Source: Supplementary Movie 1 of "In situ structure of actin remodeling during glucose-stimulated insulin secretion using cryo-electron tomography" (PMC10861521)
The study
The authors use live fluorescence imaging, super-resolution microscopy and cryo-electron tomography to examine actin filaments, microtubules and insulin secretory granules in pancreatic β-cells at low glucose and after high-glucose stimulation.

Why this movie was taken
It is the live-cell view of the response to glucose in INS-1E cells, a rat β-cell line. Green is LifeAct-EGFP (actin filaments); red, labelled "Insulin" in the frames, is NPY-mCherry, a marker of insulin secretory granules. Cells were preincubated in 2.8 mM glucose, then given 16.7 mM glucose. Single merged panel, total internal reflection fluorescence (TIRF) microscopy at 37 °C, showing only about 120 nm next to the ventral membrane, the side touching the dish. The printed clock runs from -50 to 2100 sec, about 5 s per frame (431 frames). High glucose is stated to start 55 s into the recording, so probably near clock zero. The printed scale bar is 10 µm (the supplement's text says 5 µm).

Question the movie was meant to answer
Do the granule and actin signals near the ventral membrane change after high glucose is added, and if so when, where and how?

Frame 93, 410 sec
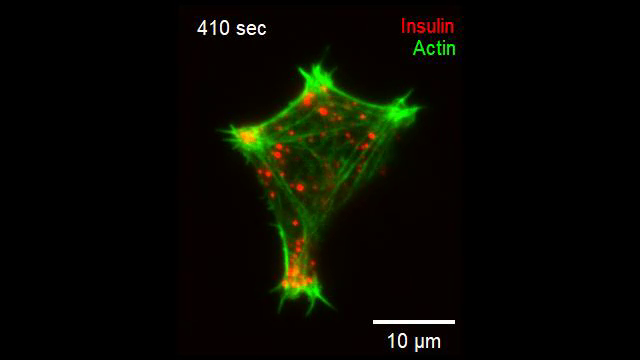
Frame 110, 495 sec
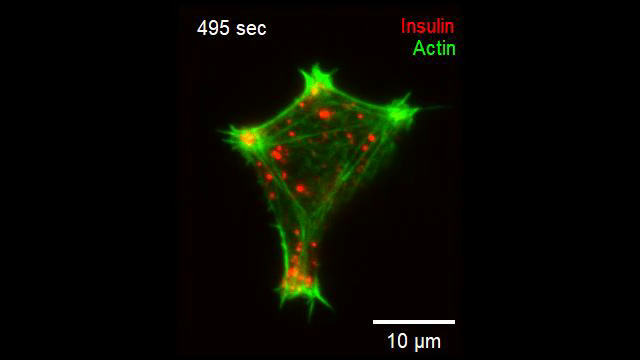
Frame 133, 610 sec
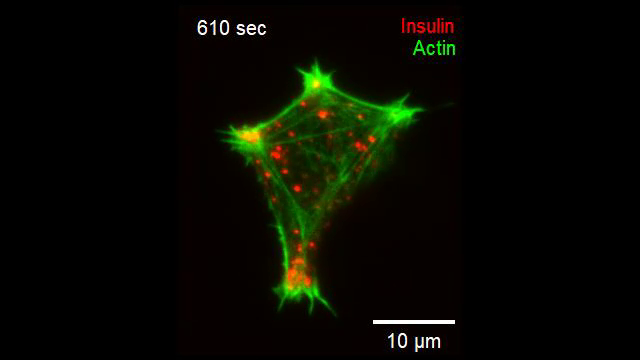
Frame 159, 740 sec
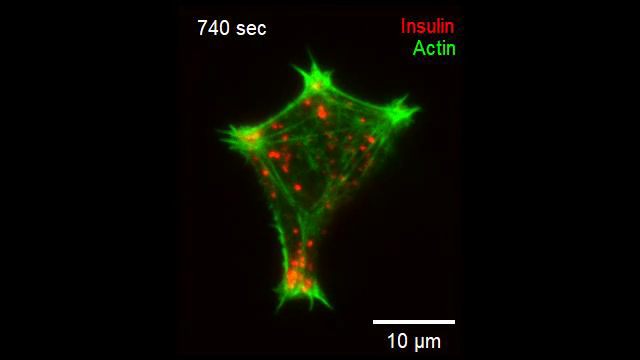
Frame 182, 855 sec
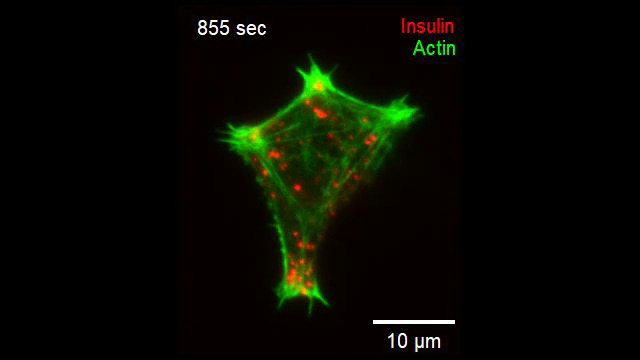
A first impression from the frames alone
A new granule holding site is founded at about 410 s and lasts to the end. Seen: only a dim punctum marks this place before it more than doubles in brightness between 405 and 410 s. From then on a bright spot occupies roughly the same 1 µm in essentially every sampled frame to 2100 s, although it stretches into a chain, condenses, and has smaller puncta around it. The summary highlights only the lower-left site that was present from the start; this one appears during high glucose. Inference: the cell may assemble or activate a capture site, for example a docking-protein patch or a microtubule end, which then gathers and gives out granules for almost half an hour.

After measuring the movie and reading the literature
Bright granule hops from corner, then stays
In one cell, about seven minutes after sugar was added, one very bright insulin-granule body most likely hopped roughly 2 micrometres from a crowd in the cell's corner onto a spot where a faint granule already sat, and a bright body then stayed within about a micrometre, slowly wandering, for the rest of the movie.

What cannot be tested here: no label for microtubules, scaffold, lysosomes or fusion, no useful low-glucose stretch, and this is one event in one cell.

The reader noticed something real. Just inside the upper corner of this β-cell, a dim granule spot becomes a saturating bright one between 405 and 410 s. Red there rises 3.3-fold in one frame, the largest of seven sudden lasting gains in the movie. A bright body is then traceable close by in every frame to the end.

The explanation changes once the neighbourhood is included. In the very same frame the crowd of granules in the corner loses a matching lump about 2 µm away: 11,602 lost, 10,950 gained. Of 430 frame steps this is the largest loss in that ring. The simplest reading is that one large granule body, or tight cluster, hopped out and stopped. It did not gather gradually. Because red is clipped and no frame shows transit, arrival from deeper in the cell is unlikely but open.

Nor was the place new. A dim punctum sat there in every frame from 51 to 92; only 1.5% of the cell is so steadily occupied. The body may have been caught at a ready holding point. But none of the six other sudden arrivals landed on a resident, so one case of seven, picked after the fact, is no rule.

Nor is the place strictly fixed. The body stays within 1 µm of its median position, yet only 30% of frames lie within 0.5 µm of the landing point, and after about 1250 s that point holds no spot. After about 860 s it stretches and splits, so one continuous body is inferred rather than seen.

One measurement goes against calling the stay ordinary. A bright peak remains within 1 µm of the landing point in 91% of later frames, more than for the other bright spots outside the lower stalk (next 72%). Against that, a spot already present in low glucose lasts for 78% of the whole movie, and stalk sites do better. Long stays therefore predate high glucose, and no glucose effect can be claimed.

The source paper uses the movie only for whole-cell intensity; its figures and model show no such event. The nearest known work shows INS-1 granules switching between runs and rest; variable residence is also known. Hot-spot scaffolds are known but untested here.

Verdict: a probable relocation of one bright body and a long stay nearby, a known kind of behaviour. A newly founded capture site is not supported.

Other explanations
1. New capture site built in high glucose (reader's view), about 5%. For: about 28 min in the neighbourhood, at the long end for non-stalk spots. Against: one-step arrival with matched loss; place already occupied; landing point later empty. No scaffold label.
2. Body caught at a pre-existing holding point (an addition to the hop), about 15%. For: 1.5% chance by area. Against: 1 of 7 sudden arrivals landed on a resident, 0 of the other 6, although those are weaker, three had no more than 32 prior frames or were near the start, and the detector is biased against occupied places; post hoc.
3. Vertical arrival into the evanescent field, about 12%. For: instant brightening, no transit seen. Against: largest neighbour loss of 430 steps in the same frame.
4. The dim granule itself brightening (pH, nearer the glass), about 3%. Against: matched loss; signal does not disperse as in fusion.
5. Artefact, under 2%: green shift 0.05 px, no duplicates.
6. Lysosome or crinosome instead of granules: not excluded; concerns identity, not the hop.

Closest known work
Nearest: PMC4195697 (opened): INS-1 cells in TIRF; granules stationary, diffusive-like or directed, some switching within one trajectory; directed runs about 1.2 µm/s, 12% in low and 24% in high glucose. Same: move-then-stop under the membrane at compatible speed. Differs: 60 s movies of single granules. Left as new: only one example of an unusually bright body relocating and remaining nearby for about 28 min.
PMC9478610 (opened): review; granules arrive, reside for widely different times, depart; 'resting newcomers'. Differs: sequences of 25 s scale.
PMC10250740, PMC8918791, PMC8635970, all opened: scaffolds and microtubules at secretion hot spots; no label here tests them.
PMC11605659 (opened): CD63 bodies versus NPY granules; reminder that the body needs identification.

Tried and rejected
Arrival search: 7 candidates, mostly weak, too few for rates before and after glucose. Landing-on-resident test over these 7: 1 yes, 6 no. Persistence comparison: went partly against calling the stay ordinary. Movie 2: too crowded. Trackers on other spots often merged, e.g. those started at (278,153), (284,145) and (302,135) end at the same point, so their step sizes are not relied on. One script returned nothing. No clear actin mark under the landing point in mean green; image blocking limits this. Counting puncta joining and leaving was not attempted as a number.

